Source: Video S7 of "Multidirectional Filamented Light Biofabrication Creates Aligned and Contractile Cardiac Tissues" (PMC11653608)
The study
The authors mix heart muscle cells at high density into a light-curable gelatin hydrogel (GelMA) and harden it with projected filamented UV light, which leaves microfilaments and microchannels in the gel. They vary the directions of projection and test what this does to cell arrangement, contraction and calcium activity.

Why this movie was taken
It is the calcium recording of a "directional" tissue, made by projecting light along one axis; a companion movie shows a two-layer tissue made with light at 90°. The cells are most likely human iPSC-derived cardiomyocytes (45 × 10⁶ cells per mL in the related movies), but this is not stated for this file. Single grayscale panel; intensity is taken to report calcium (brighter when calcium is higher). The indicator, frame interval, scale, age of the tissue and whether it was electrically stimulated are not given in the available text. No labels or clock seen in the frames supplied.

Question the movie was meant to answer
How does the calcium signal change over time and across the tissue, and do different regions behave alike?

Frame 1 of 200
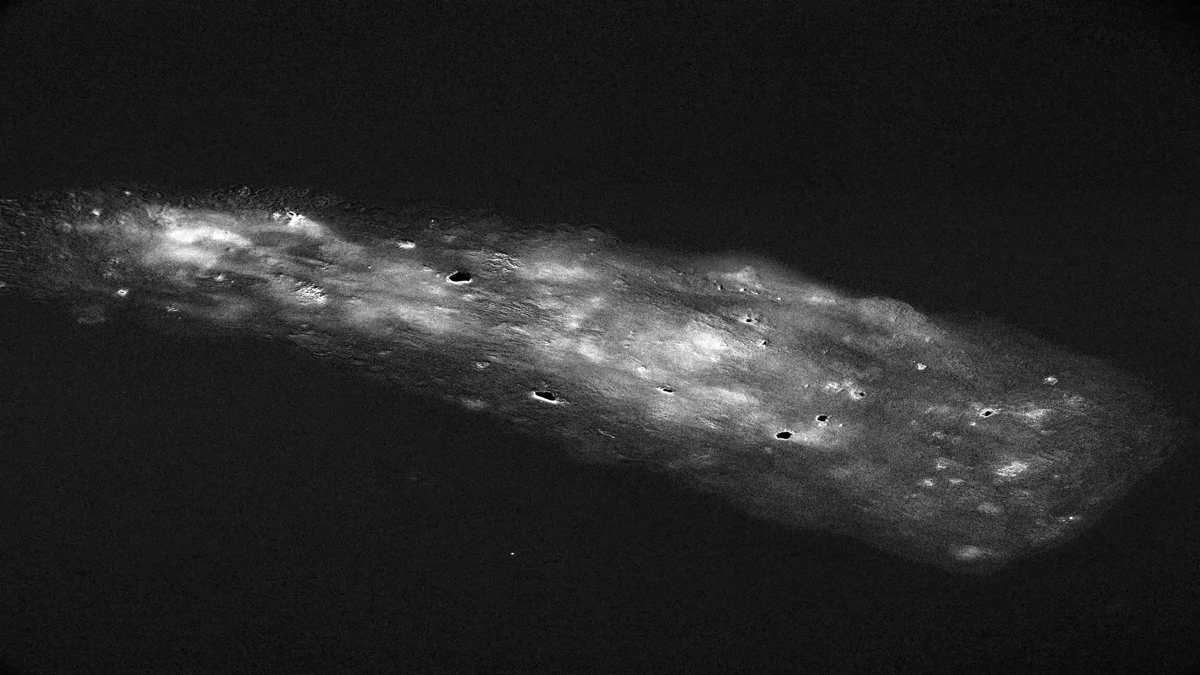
The tissue is a strip of densely packed heart muscle cells, probably human iPSC-derived cardiomyocytes, embedded in gelatin hydrogel whose light-cured filaments and channels run along one axis. In cardiomyocytes generally, an action potential opens L-type calcium channels, and the entering calcium triggers a larger release from the sarcoplasmic reticulum through ryanodine receptors. Calcium binding to troponin then permits contraction, and SERCA and the sodium-calcium exchanger clear it so the cell relaxes. Gap junctions pass excitation between cells, so a well-coupled strip should fire as one unit, whereas poorly coupled patches would flash independently or late. The recording tests which of these this tissue does.

At this moment the cells carry a patchy indicator signal, strongest along the core and toward the narrower end, and weaker in the broad rounded end and along the margins. Fine streaks and elongated bright patches follow the strip's long axis, consistent with cells aligned along the filaments. The small dark holes are probably voids or channel openings without cells. One frame cannot separate resting calcium from a transient in progress; the patchiness may equally reflect cell density, tissue thickness, focus or indicator loading, so only brightness changes over time can reveal activity.

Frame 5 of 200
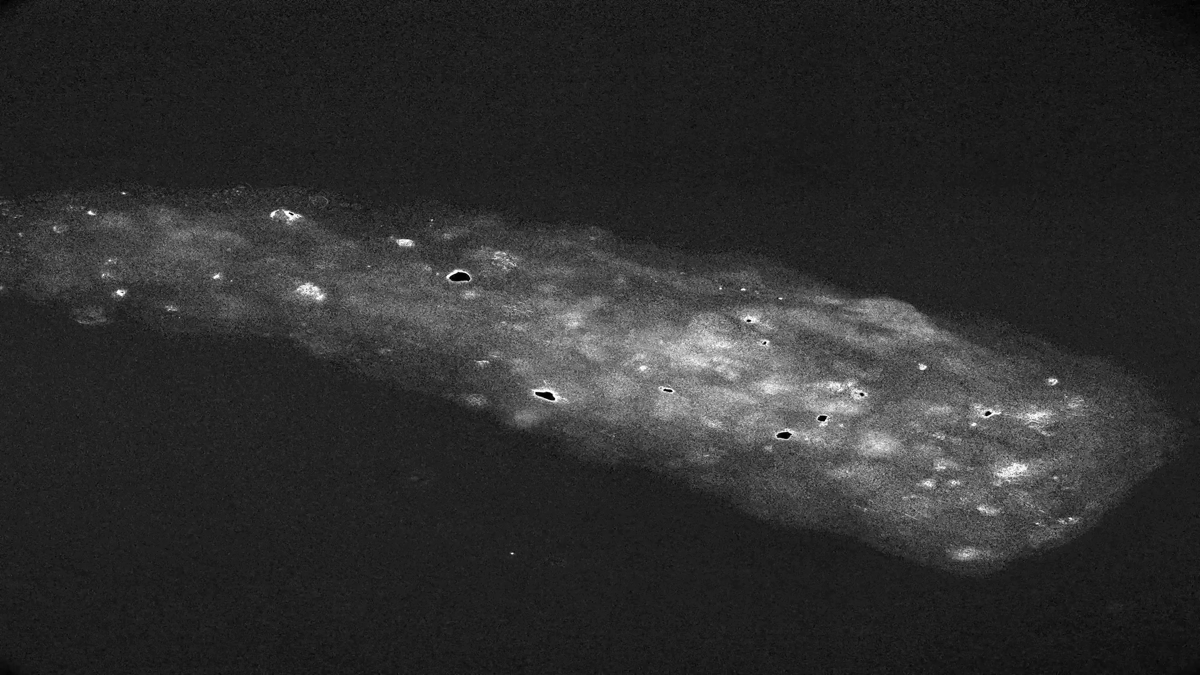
The strip was caught during a calcium transient, and its cells are now clearing calcium on different schedules. The narrow end, brightest at first, dims early and most completely. Meanwhile, a cell group on the margin near the broad end flares, with a smaller patch in the core, then patches closer to the broad end brighten. By frame 5 the margin group has faded and the remaining signal lies mostly in the middle and broad end. This order fits excitation reaching the broad end later, but slower calcium removal there could contribute, and the onset was not recorded. The late, separate flares suggest imperfect coupling between cell groups. The fall in the indicator probably reflects SERCA and sodium-calcium exchange.

The compact bright spots barely change, so they are probably dead or overloaded cells, not beating ones. The fine streaks fade with the transient, so they may partly reflect contractile movement and are weaker evidence of alignment than I suggested; the elongated patches still follow the axis.

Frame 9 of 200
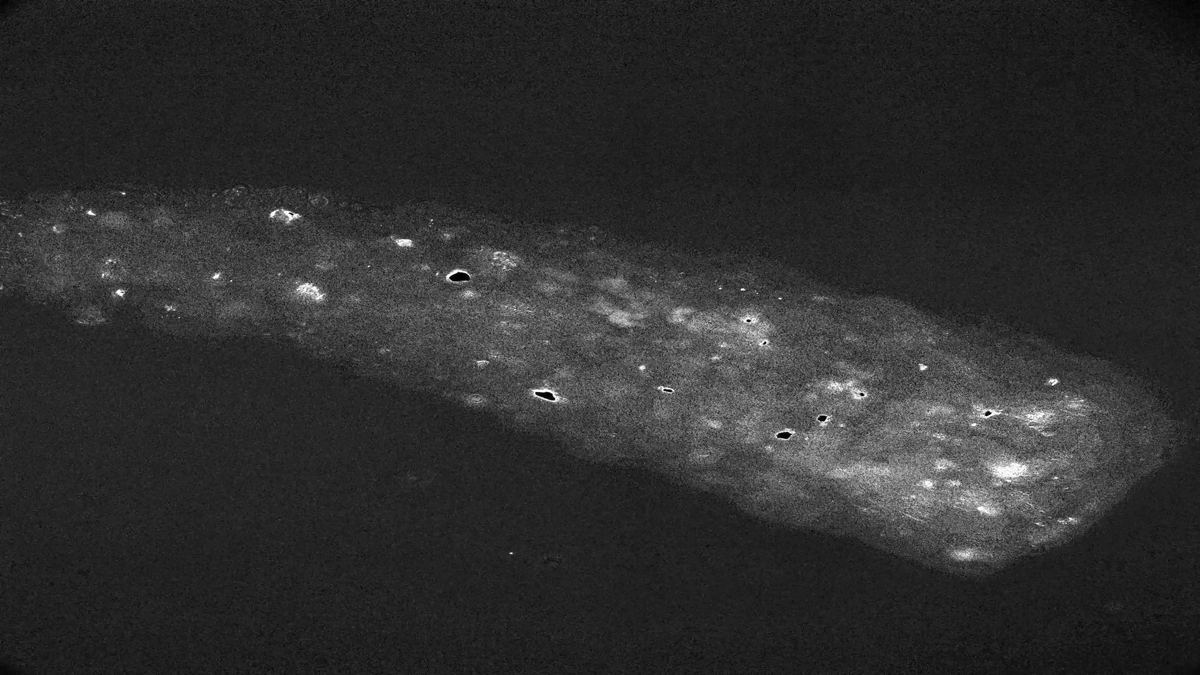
The cells now fall out of step more plainly. The middle of the strip clears most of its calcium while parts of the broad end are still gaining it. A patch near the broad tip rises at frame 6. At 7 an axial stretch along the margin opposite the group that flared earlier switches on, first at its end nearer mid-strip, and by 8 the rise has reached farther toward the tip. Slow removal could keep these cells bright but could not brighten them, so they were either activated late or fired from a pacemaker of their own. The stepwise spread fits conduction from cell to cell along the strip's axis.

At frame 8 a chain of elongated patches in the middle, toward the other margin, lights up abruptly amid tissue that is already dim, and by frame 9 it is fading. Its neighbours do not follow. These cells were probably either excited late through weak gap-junction coupling or fired on their own, for instance by spontaneous sarcoplasmic reticulum release; a repeat at a fixed delay in the next beat would favour late excitation. The narrow end stays near its low level, with no new beat yet.

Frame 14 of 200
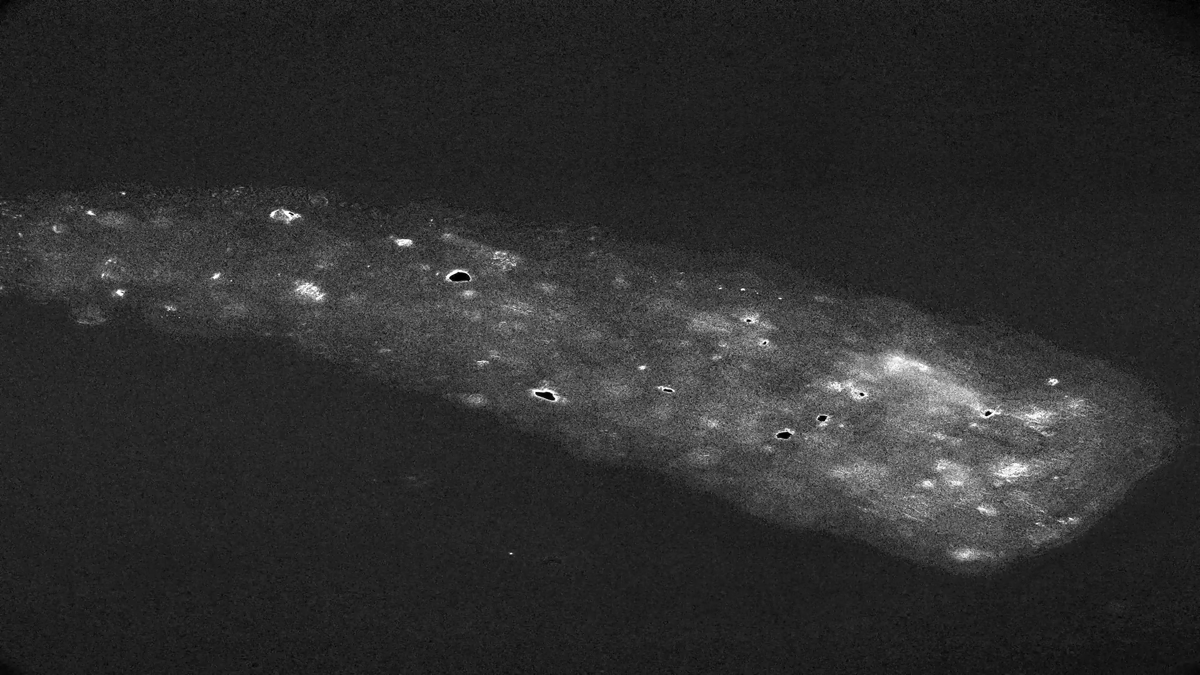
A group of cells in the broad end fires as a local unit while the tissue around it is mostly in decay. Between frames 12 and 13 an elongated band toward one margin jumps from dim to among the brightest areas, then begins to fade by frame 14. The fast rise and slower fall fit calcium release followed by removal. The whole band lights within one frame, so its cells are probably well coupled to each other, and it runs roughly along the strip's axis, as filament-guided coupling would predict. Most neighbours do not follow; they may be weakly connected or still refractory from their own recent transient.

At frame 13 a thin streak beside a void nearer the narrow end also brightens, as does a small cluster deeper in the broad end. These separated sites lighting together could share a late trigger, or coincide by chance. Earlier activity in the middle has largely subsided, and the narrow end remains quiet, so this is not yet a tissue-wide beat.

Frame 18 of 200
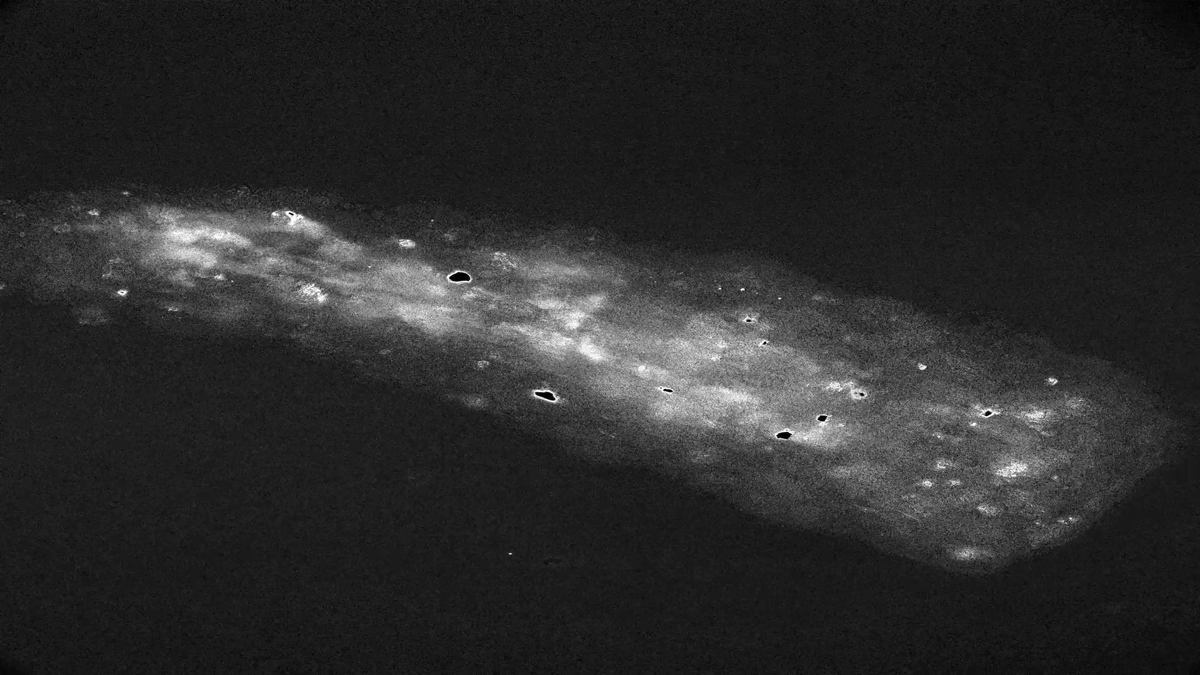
The tissue fires a new beat, and its core leads. Through frame 17 the cells mostly finish clearing calcium, and the late-firing band in the broad end fades by frame 16. Just before the beat, a short streak among the voids toward the broad end and a soft patch near the narrow end brighten at frame 16; whether either helped trigger the beat is unknown.

Between frames 17 and 18, cells from near the narrow end through the middle light up together, so excitation probably spread rapidly through gap junctions along the strip. It crossed the core within one frame interval, hiding its origin and direction.

The broad end and both margins stay dim, much as in frame 1. That frame's bright core therefore largely reflected a transient, not just cell density or loading. The repeat supports a well-coupled core with a broad end that lags, provided the broad end now follows. Dim margins could be weakly coupled or contain few active cells.

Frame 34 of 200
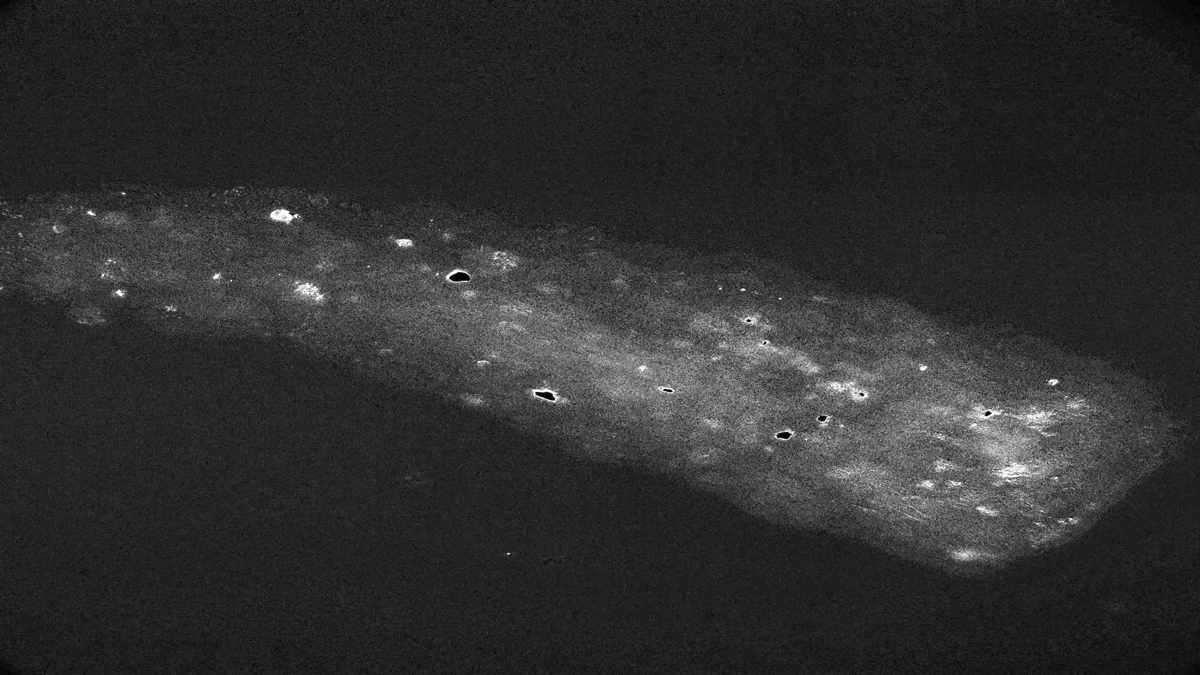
The tissue runs through the staggered sequence again, and most of its late flashes keep roughly their place after the core. The marginal group near the broad end flares at frame 19, one frame after the core, and fades by 23, while the narrow end clears calcium first. At 22 patches among the broad-end voids gain calcium afresh, 4 frames after the core, rather than simply lingering. The mid-strip chain lights again at 26, 8 frames after the core, and the broad-end band by 29, close to its earlier delay. This favours late excitation through weak or roundabout coupling and makes chance sarcoplasmic reticulum release unlikely, although separate pacemakers running near the core's rate could give the same order.

One group fits less well. The stretch along the opposite margin fires again at 21-22, about 15 frames after its first firing, whereas the core took at least 17 frames to repeat.

By frame 34 the band has faded. A streak among the voids, resembling the one at frame 16, is bright, and calcium rises softly along the middle while the narrow end stays low. These cells may be starting the next beat.

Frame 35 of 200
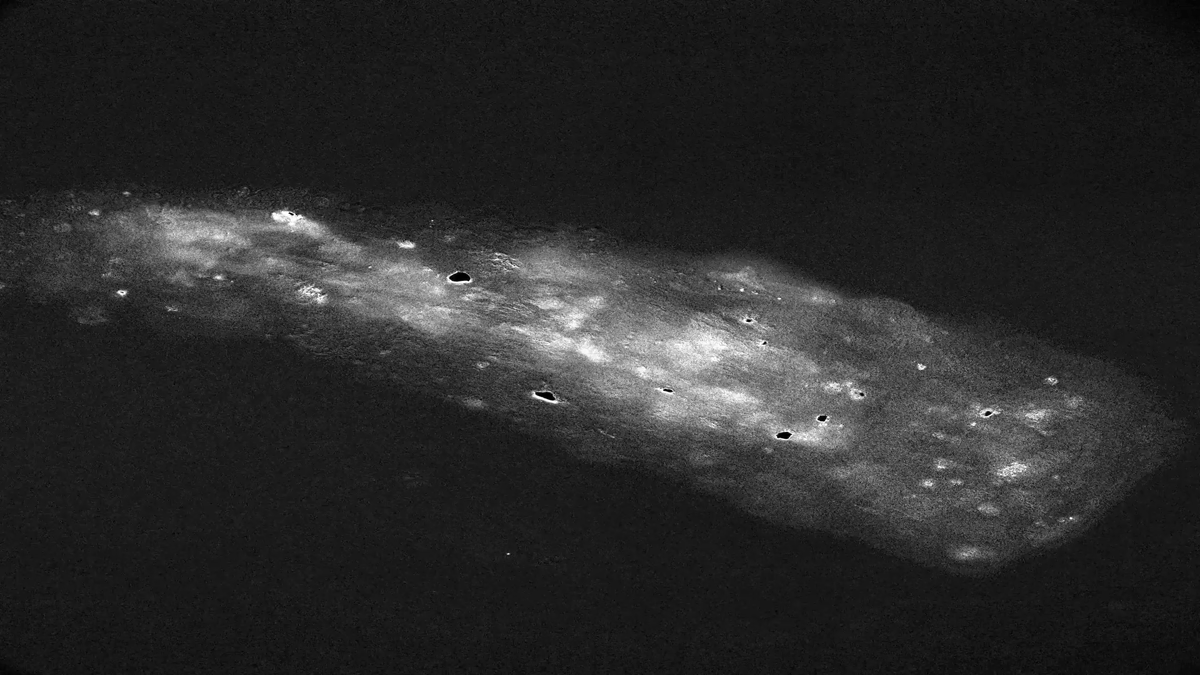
The tissue fires its next beat, and again the core leads: between frames 34 and 35 cells from near the narrow end through the middle raise calcium together, while the broad end does not join. The previous core upstroke fell between frames 17 and 18, so the cycle is about 17 frames. With frame 1's similar bright core, this points to a steady rhythm, from a stable pacemaker or external pacing.

The narrow end goes from quiet to bright in one frame, so the core probably still conducts quickly, with the origin unresolved. The soft rise in the middle at frame 34 may have been the start of this upstroke, but the streak among the voids does not visibly spread outward, so its role as trigger stays unproven.

The broad end looks dimmer, but the empty background darkens too, so display rescaling may exaggerate its fall. Fine axial streaks sharpen across the core with the upstroke, supporting a contribution from contraction.

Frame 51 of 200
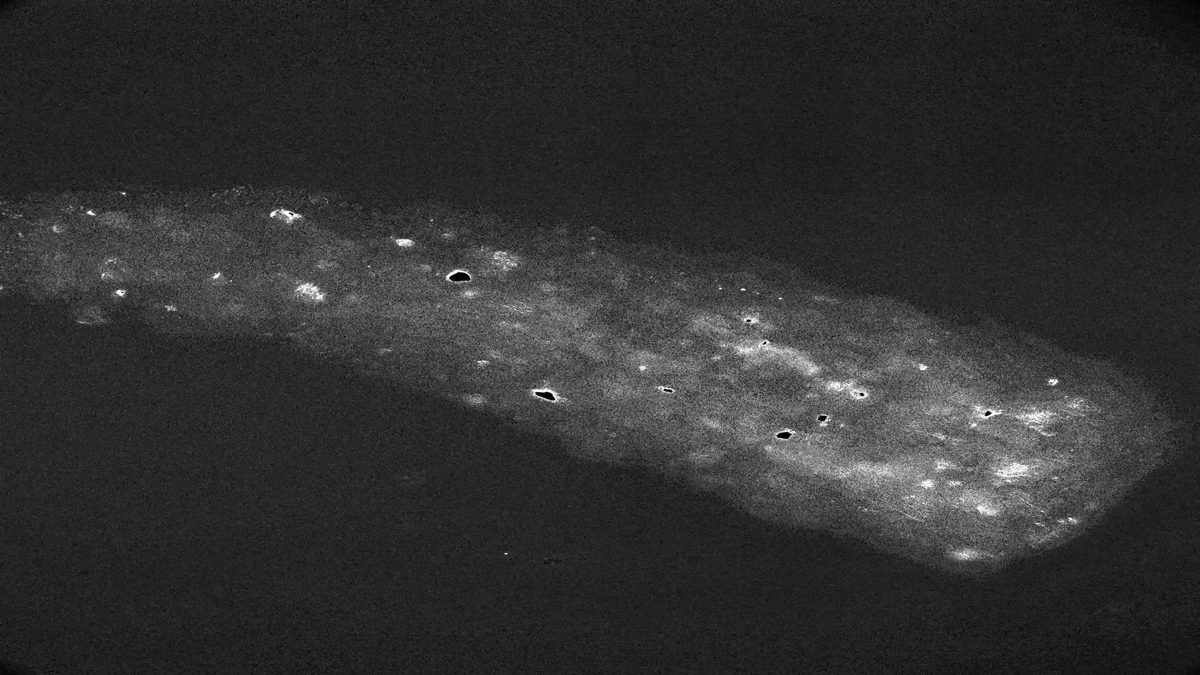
The tissue completes a third round of the staggered sequence, but its late groups do not all keep the core's time. The marginal group again fires one frame after the core, at 36, and is nearly spent by 40. The patches among the broad-end voids rise at 40-41, now 5-6 frames after the core against 4 before. The mid-strip chain lights at 42, 7 frames after the core, and the broad-end band at 47, 12 frames after. Such repeats make chance calcium release very unlikely.

The stretch along the opposite margin behaves differently. It fires at 36 and again at 50-51; with its firings at 7 and 21-22, it repeats every 14-15 frames while the core takes 17. It has moved from several frames behind the core to just ahead of the next beat. A group beating faster than the core needs a trigger other than the core, so these cells probably carry their own pacemaker and are weakly joined to the rest.

By frame 51 the band has faded and the streak among the voids is bright, as it was at 33-34, shortly before the core fired. The narrow end stays quiet. No continuous wave links these groups, so local rhythms explain the order better than excitation returning to the core.

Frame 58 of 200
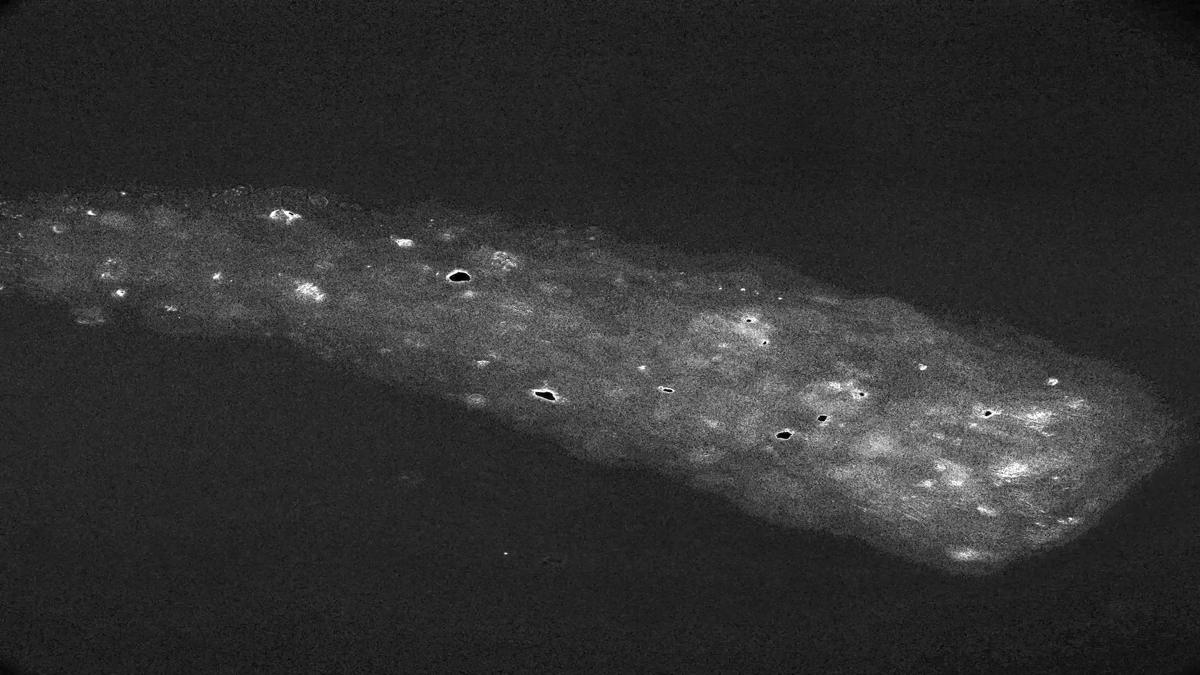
The tissue fires its fourth recorded beat on schedule, and one margin follows the core by a single frame. The core raises calcium at frame 52, 17 frames after the last upstroke. At 53 a thin line of cells along that margin lights up with the marginal group near the broad end, so this margin contains active cells excited late, not few active cells as I suggested. Excitation probably reaches the group along this axial path. The group also fired one frame after the core in the two previous beats, so its coupling to the core is steady.

The streak bright at 51 loses its contrast as the core around it fires, consistent with refractory cells. Axial streaks sharpen at 53, probably reflecting contraction following calcium release.

The narrow end again clears first. At 57 cells around two small voids gain calcium afresh, about 5 frames after the core, as at 23 and 40, so their brightness at 58 is late firing rather than slow removal. Patches among the broad-end voids begin to rise at 58, 6 frames after the core; they followed by 4 and then 5-6 in earlier beats. The mid-strip chain has not yet fired, consistent with its delay of 7-8 frames.

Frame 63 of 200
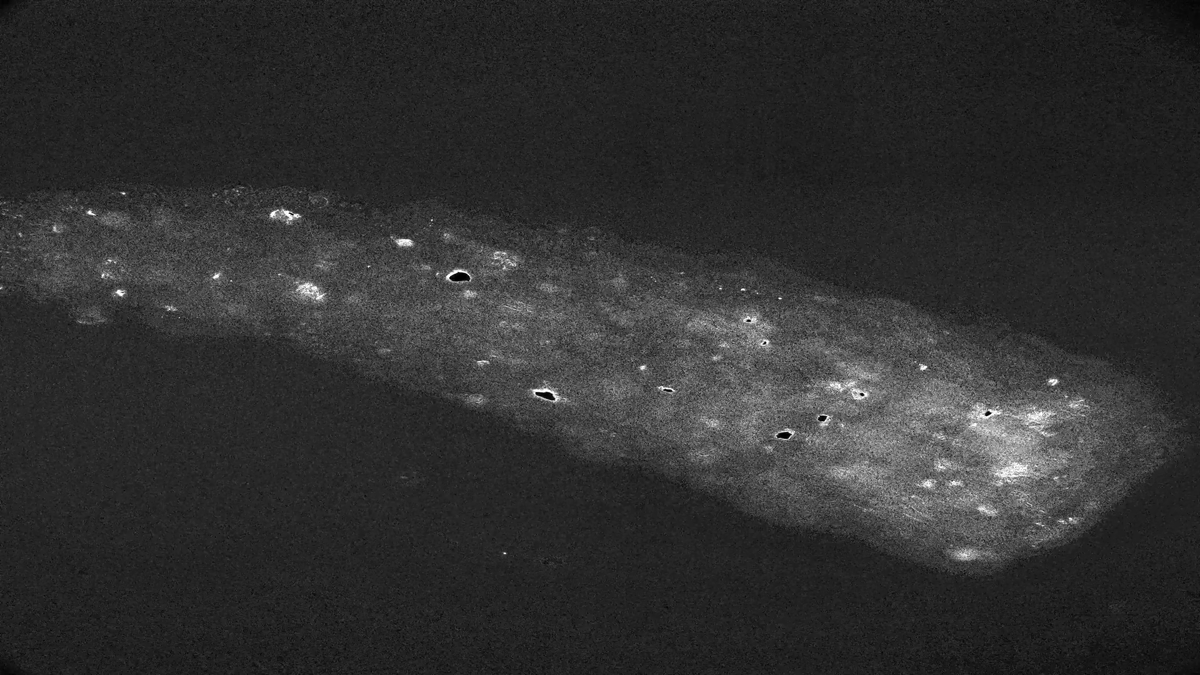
The mid-strip chain fires on time, but the groups around it do not hold a fixed order. Patches among the broad-end voids, already rising at 58, are bright at 59, and the chain follows at 60, 8 frames after the core. In the first two beats these patches led the chain by 4 frames and in the third by about 2; now they lead by one or two. A shrinking gap is not what a fixed handoff from patches to chain would give, so each group probably has its own lag or its own slow rhythm.

At 61 a short streak beside the large void nearer the narrow end lights faintly, about 9 frames after the core, somewhat sooner than its 10-11 frames earlier on. As the chain's calcium falls, cells near the broad tip gain it at 62-63, 11 frames after the core. This tip patch last fired at 47-48 and before that at 32 and 16, so it repeats about every 16 frames, slightly faster than the core.

The narrow end stays quiet, with no new beat.

